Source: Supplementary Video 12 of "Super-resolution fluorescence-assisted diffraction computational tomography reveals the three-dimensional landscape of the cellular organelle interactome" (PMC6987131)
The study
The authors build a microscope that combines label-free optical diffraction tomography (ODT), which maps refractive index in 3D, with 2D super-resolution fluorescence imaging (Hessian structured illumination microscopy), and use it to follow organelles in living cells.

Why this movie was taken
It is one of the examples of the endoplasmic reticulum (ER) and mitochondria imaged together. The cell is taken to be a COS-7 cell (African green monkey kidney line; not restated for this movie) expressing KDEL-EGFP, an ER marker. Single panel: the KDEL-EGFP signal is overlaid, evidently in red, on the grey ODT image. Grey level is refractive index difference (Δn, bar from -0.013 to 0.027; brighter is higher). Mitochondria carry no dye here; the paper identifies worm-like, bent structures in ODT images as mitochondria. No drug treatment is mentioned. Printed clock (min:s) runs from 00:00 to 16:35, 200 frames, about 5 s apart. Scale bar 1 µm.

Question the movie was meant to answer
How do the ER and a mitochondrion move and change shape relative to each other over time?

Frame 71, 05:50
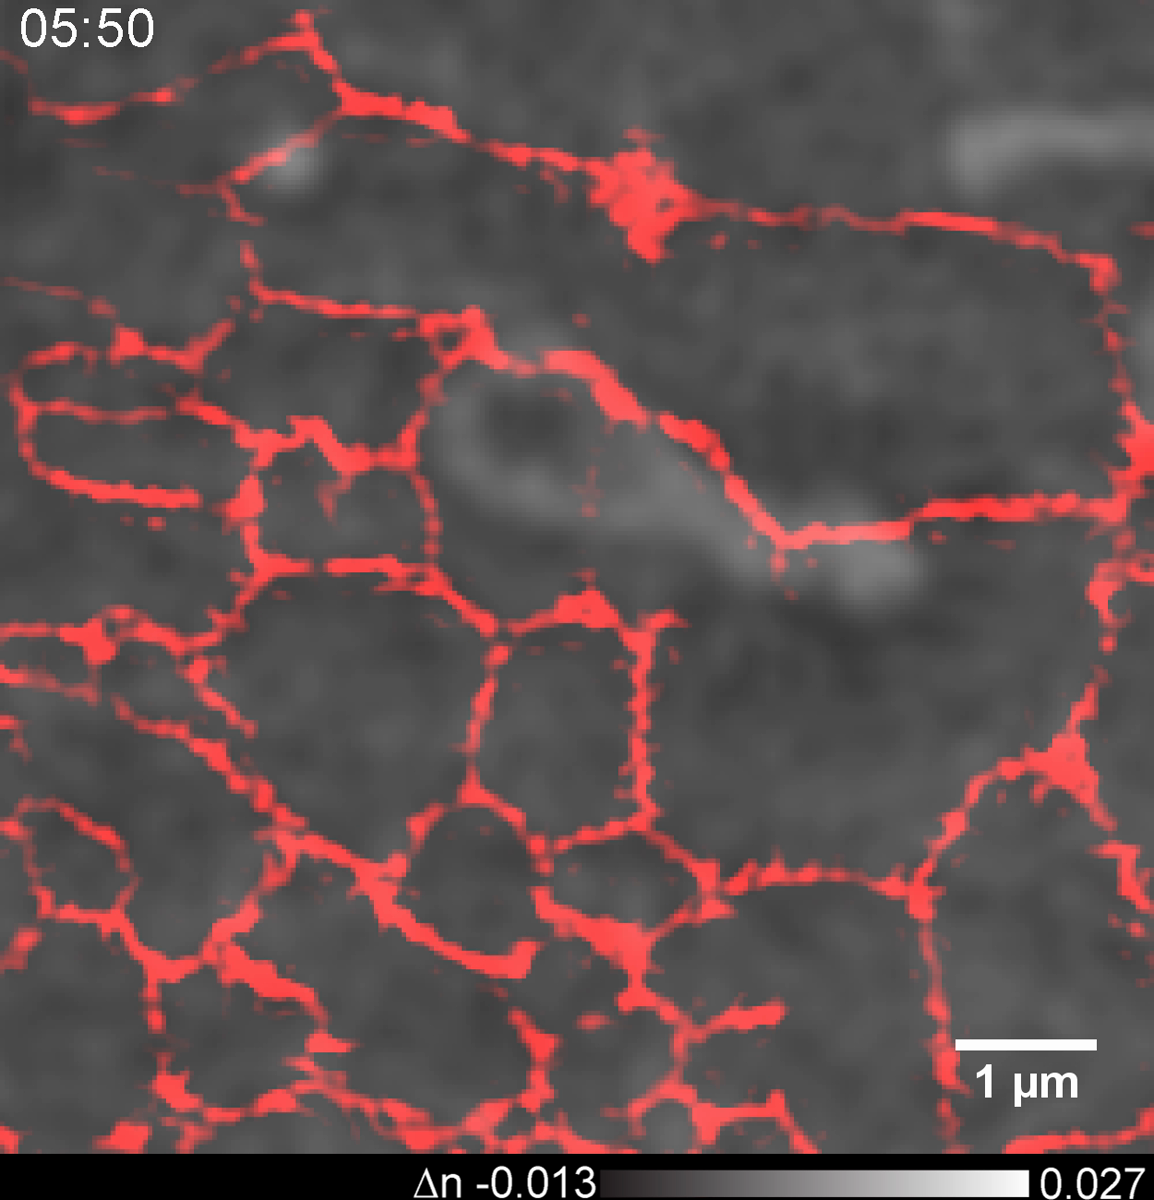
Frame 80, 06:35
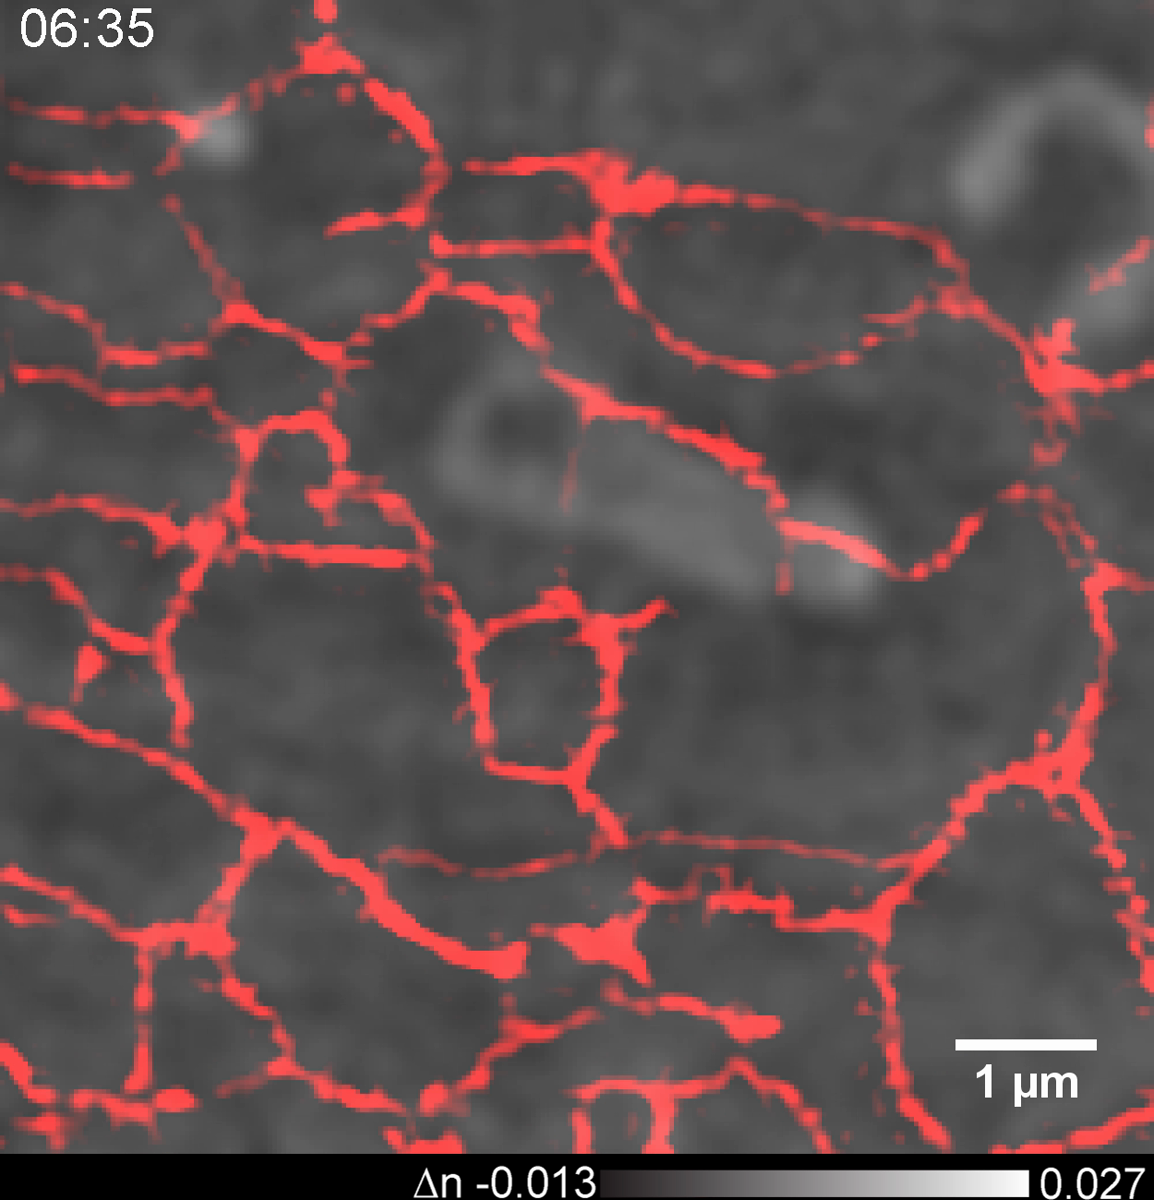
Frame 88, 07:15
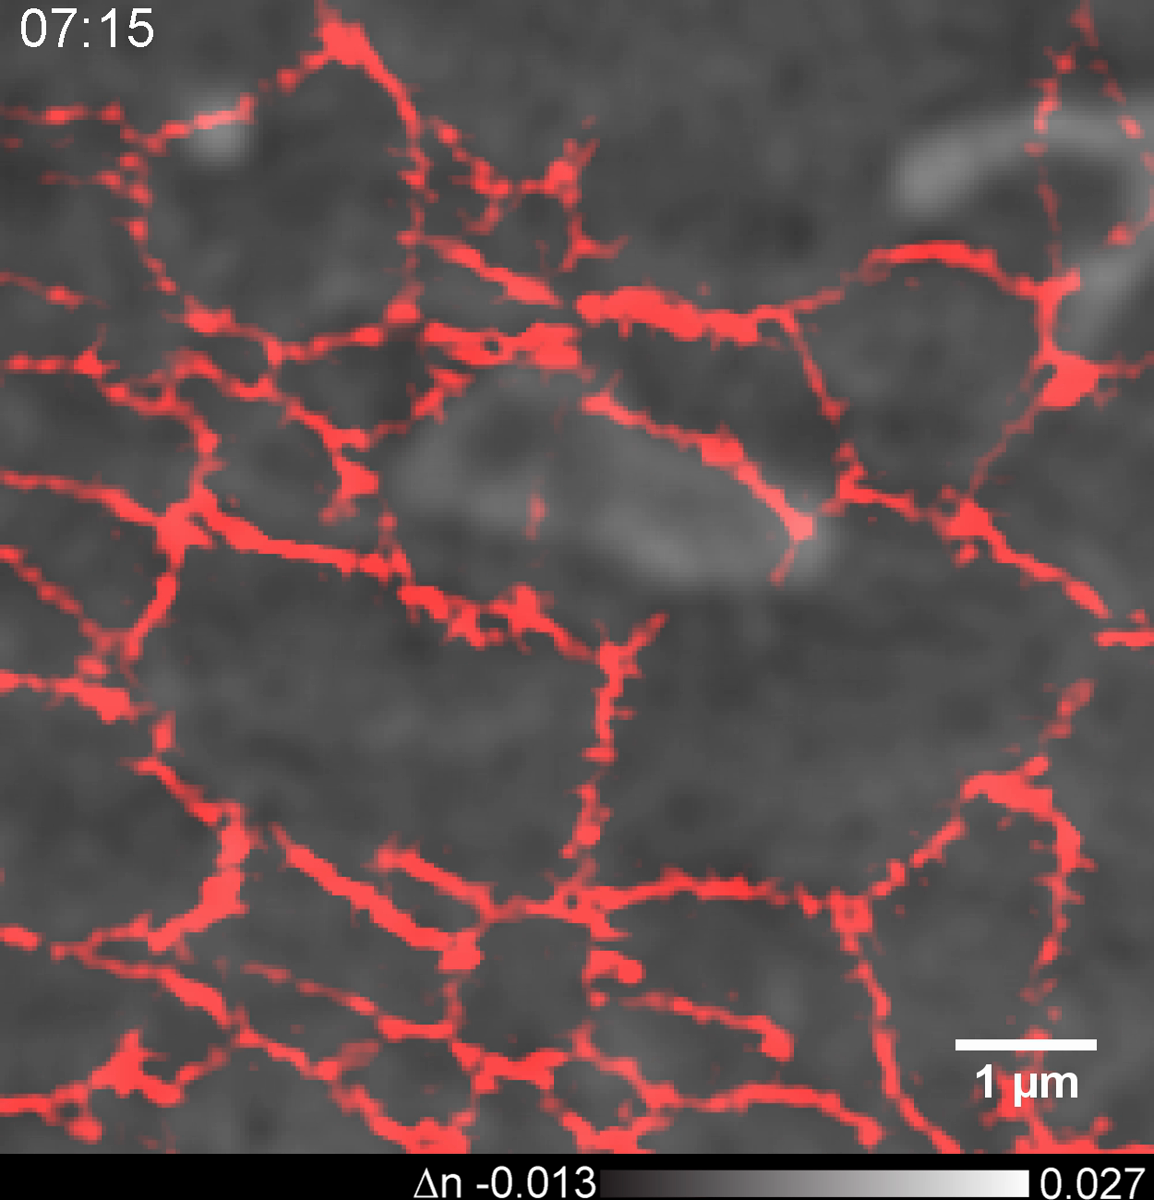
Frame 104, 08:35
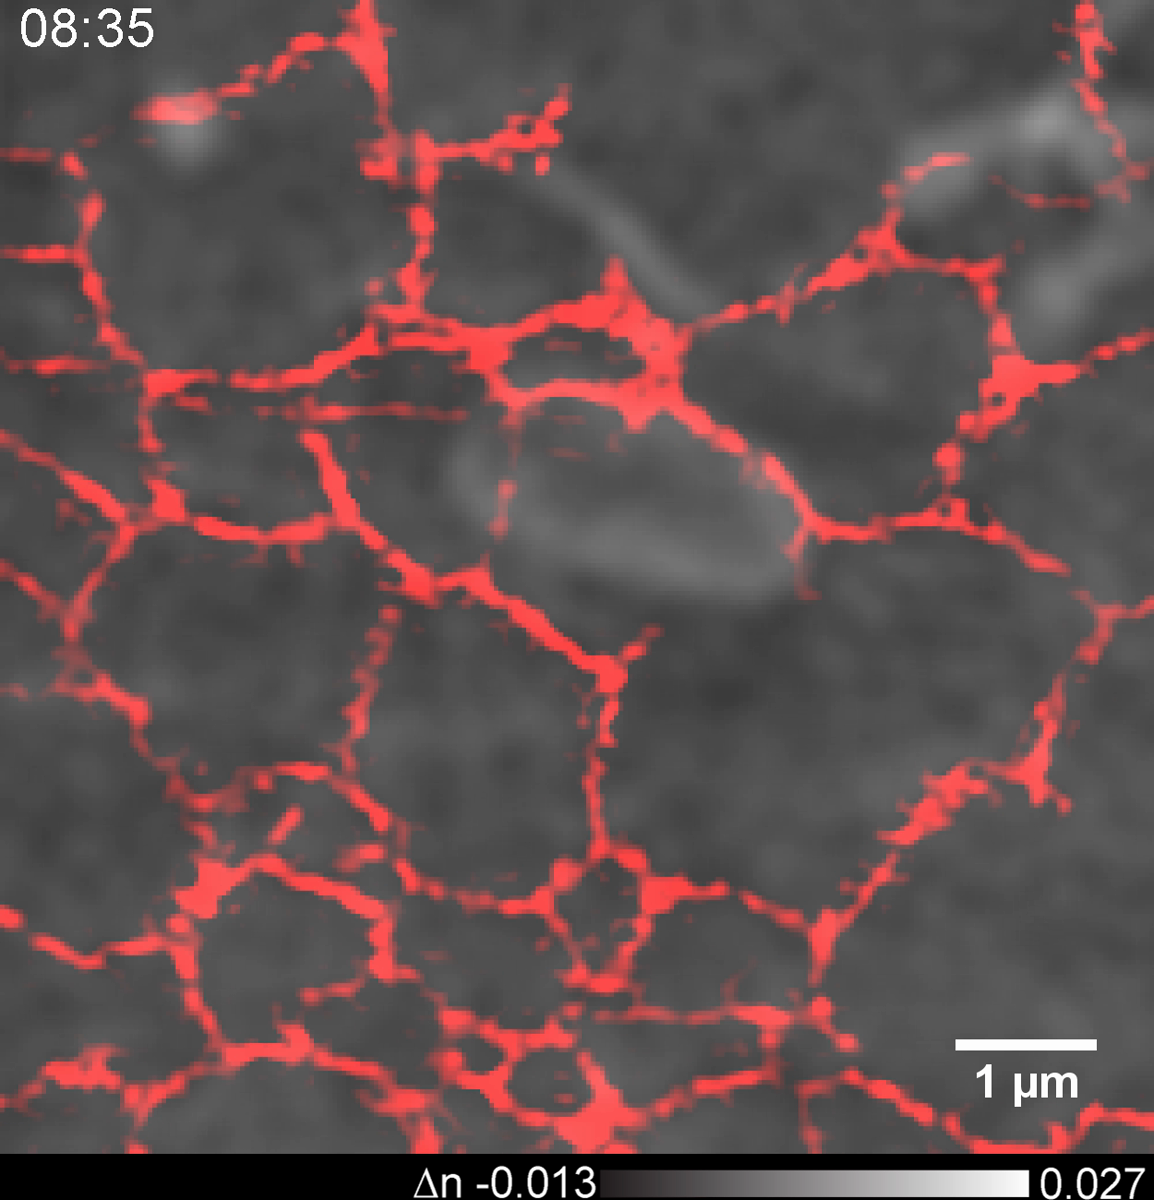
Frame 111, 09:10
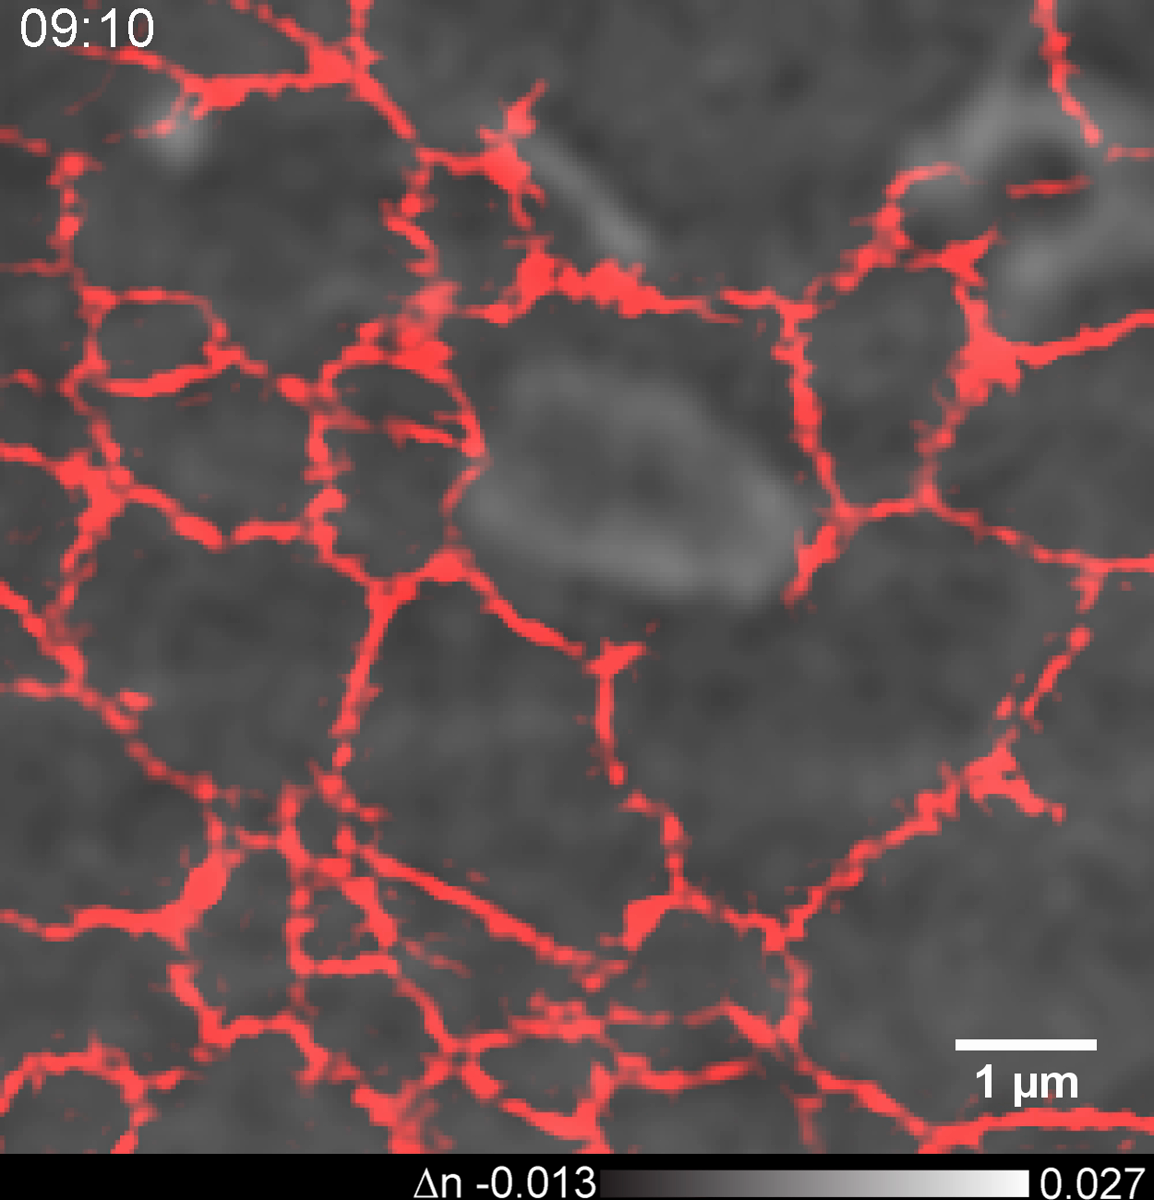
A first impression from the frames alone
An ER stub tip keeps its place for minutes while its own feeding tubules and the mitochondrion move around it. Seen: a short ER tip crosses or touches the mitochondrion from about 04:40 and is later the free end of changing tubules (09:25, 10:55, 12:35, 13:15). It stays within about 0.1-0.2 µm while the mitochondrial edge retreats and returns and while the arm swings past. It is an isolated spot off the organelle around 14:55. Established: most ER tubule tips and junctions move on a scale of seconds, whereas ER-plasma membrane contacts can be long-lived. Inference: the tip is anchored to something immobile outside this mitochondrion, and ER tubules repeatedly reconnect to that site.

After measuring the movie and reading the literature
An ER tubule end stays pinned for minutes
At one site in one living cell, the end of an ER tubule stayed within about 0.15 µm of the same spot in 90% of images over eleven minutes, while its parent tubules and a nearby mitochondrion moved around it.

What holds the tip is untested: this movie has no membrane, adhesion or cytoskeleton label and no depth information. The pattern is one site in one cell, and it was not found in two other movies.

The ER is a net of tubules under tension, and a blind end usually pulls back or fuses. Here, from about 04:40 to 16:05, a short stub beside a reshaping mitochondrion keeps its end in one place. Over 138 frames the spread is 57 nm in x and 72 nm in y; in 90% of frames the end is within 150 nm of its mean. It is lost or faint mainly around frames 123-137.

The reader's own refutation test was run. An end at the site is matched by an end within 150 nm one minute later in 70% of cases, against 15% for other ends, some of which are only breaks in noisy tubules. End occupancy is 0.72, against a field median of 0.08 and at most 0.28 after random shifting. In one earlier window a broken tubule near the border scores higher (0.66 against 0.54).

The surroundings move. The stem's branch point has a spread of 224 nm, unrelated to the tip. The mitochondrial edge leaves by up to 0.6 µm without taking the tip along, so the mitochondrion is not the anchor. Stage drift seems small, though the texture used to judge it may include optical fixed pattern.

The site is older than reported. In frames 26-48 the local tubule's lowest point is within 150 nm of the later site in 14 of 17 usable frames. It is sometimes a tip and sometimes a V bend, as when a taut string catches on a peg. Six further frames were unusable, mostly because the point was bridged to a neighbour. Connections there do change early on. Later, one stub with a sliding branch point is enough, and the separate spot at 14:55 is better read as a dim stem.

I infer a tether to something immobile, most likely the ventral plasma membrane. In Caco-2 cells, ventral ER-plasma membrane contacts are immobile, generally last over ten minutes and are held at focal adhesions by VAPA. Cytoskeletal pinning, or a tubule leaving the focal plane, remain open.

Video 11 reaches 0.40 in 50 frames, and a coarser recording of a moving cell barely exceeds chance. The source paper uses the movie for ER pulling a mitochondrion into a sheet and does not mention the tip. Pinned ER points are already an accepted idea. This is a sound observation of a known kind.

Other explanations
1. Pinning to a stable microtubule end, actin or intermediate filament, about 0.2. For: known ER attachments. Against: nothing specific; not separable without labels.
2. Tether to a small immobile vesicle or other organelle, about 0.1. Against: ODT at the site is not brighter than its surroundings (66-78 against 73-84 grey), weakened by masking and the nearby mitochondrion.
3. Tether to the mitochondrion, about 0.03. Against: the edge leaves by up to 0.6 µm without moving the tip.
4. Unrelated tips succeeding one another, about 0.07. For: 5 s sampling, changing connections, dim frames. Against: end persistence 0.70 at 60 s against 0.15 elsewhere; shifted ends reach at most 0.28 against 0.72.
5. Camera-fixed or reconstruction artefact, about 0.03. For: SIM texture, thresholded overlay, position fixed in the image frame. Against: continuous with a changing stem, fades at 196-200.
6. Apparent tip where the tubule leaves the optical section: cannot be excluded, and is compatible with a descent to the ventral membrane.

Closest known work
Nearest: PMC10917420 (opened by passages). In Caco-2 cells ventral MAPPER-labelled ER-PM contacts stay immobile relative to the substrate, move about 400 nm/min on average, generally last over 10 min, and are anchored at focal adhesions through VAPA. Same: immobility and time scale. Different: contact reporter and another cell line. Left as new: a single unlabelled tubule end followed while its stem connections change, at one site.
PMC11494354 (opened by passages): COS-7 ER as a liquid network; simulates pinned nodes and cites plant points persistent over minutes. In the passages read, pinning is not tracked in cells.
PMC5100027 (opened by passages): SYT1 marks stationary ER-PM contacts that stabilise plant cortical ER.
PMC3372476 (opened by passages): PTP1B-Src puncta at ER tubule tips touching the ventral membrane; puncta move apparently at random.
PMC5069484 (opened by passages): immobile ER-PM junctions after store depletion.
PMC7094074 (abstract only): plant ER remodels around fixed nodes.

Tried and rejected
- My first version said V bends came before any stub: wrong, a short tip is already present from about frame 30.
- Stronger fixed ends at upper left (up to 0.92): artefacts of my clock-mask edge.
- Peak at (1092,636), frames 26-75: breaks in a tubule near the border, not a free tip.
- Second stub near (640,620): wanders and retracts.
- Summed ER registration as drift correction: accumulation-prone.
- First Video 3 run caught the static text label; repeated without it.
- Checks failed technically.

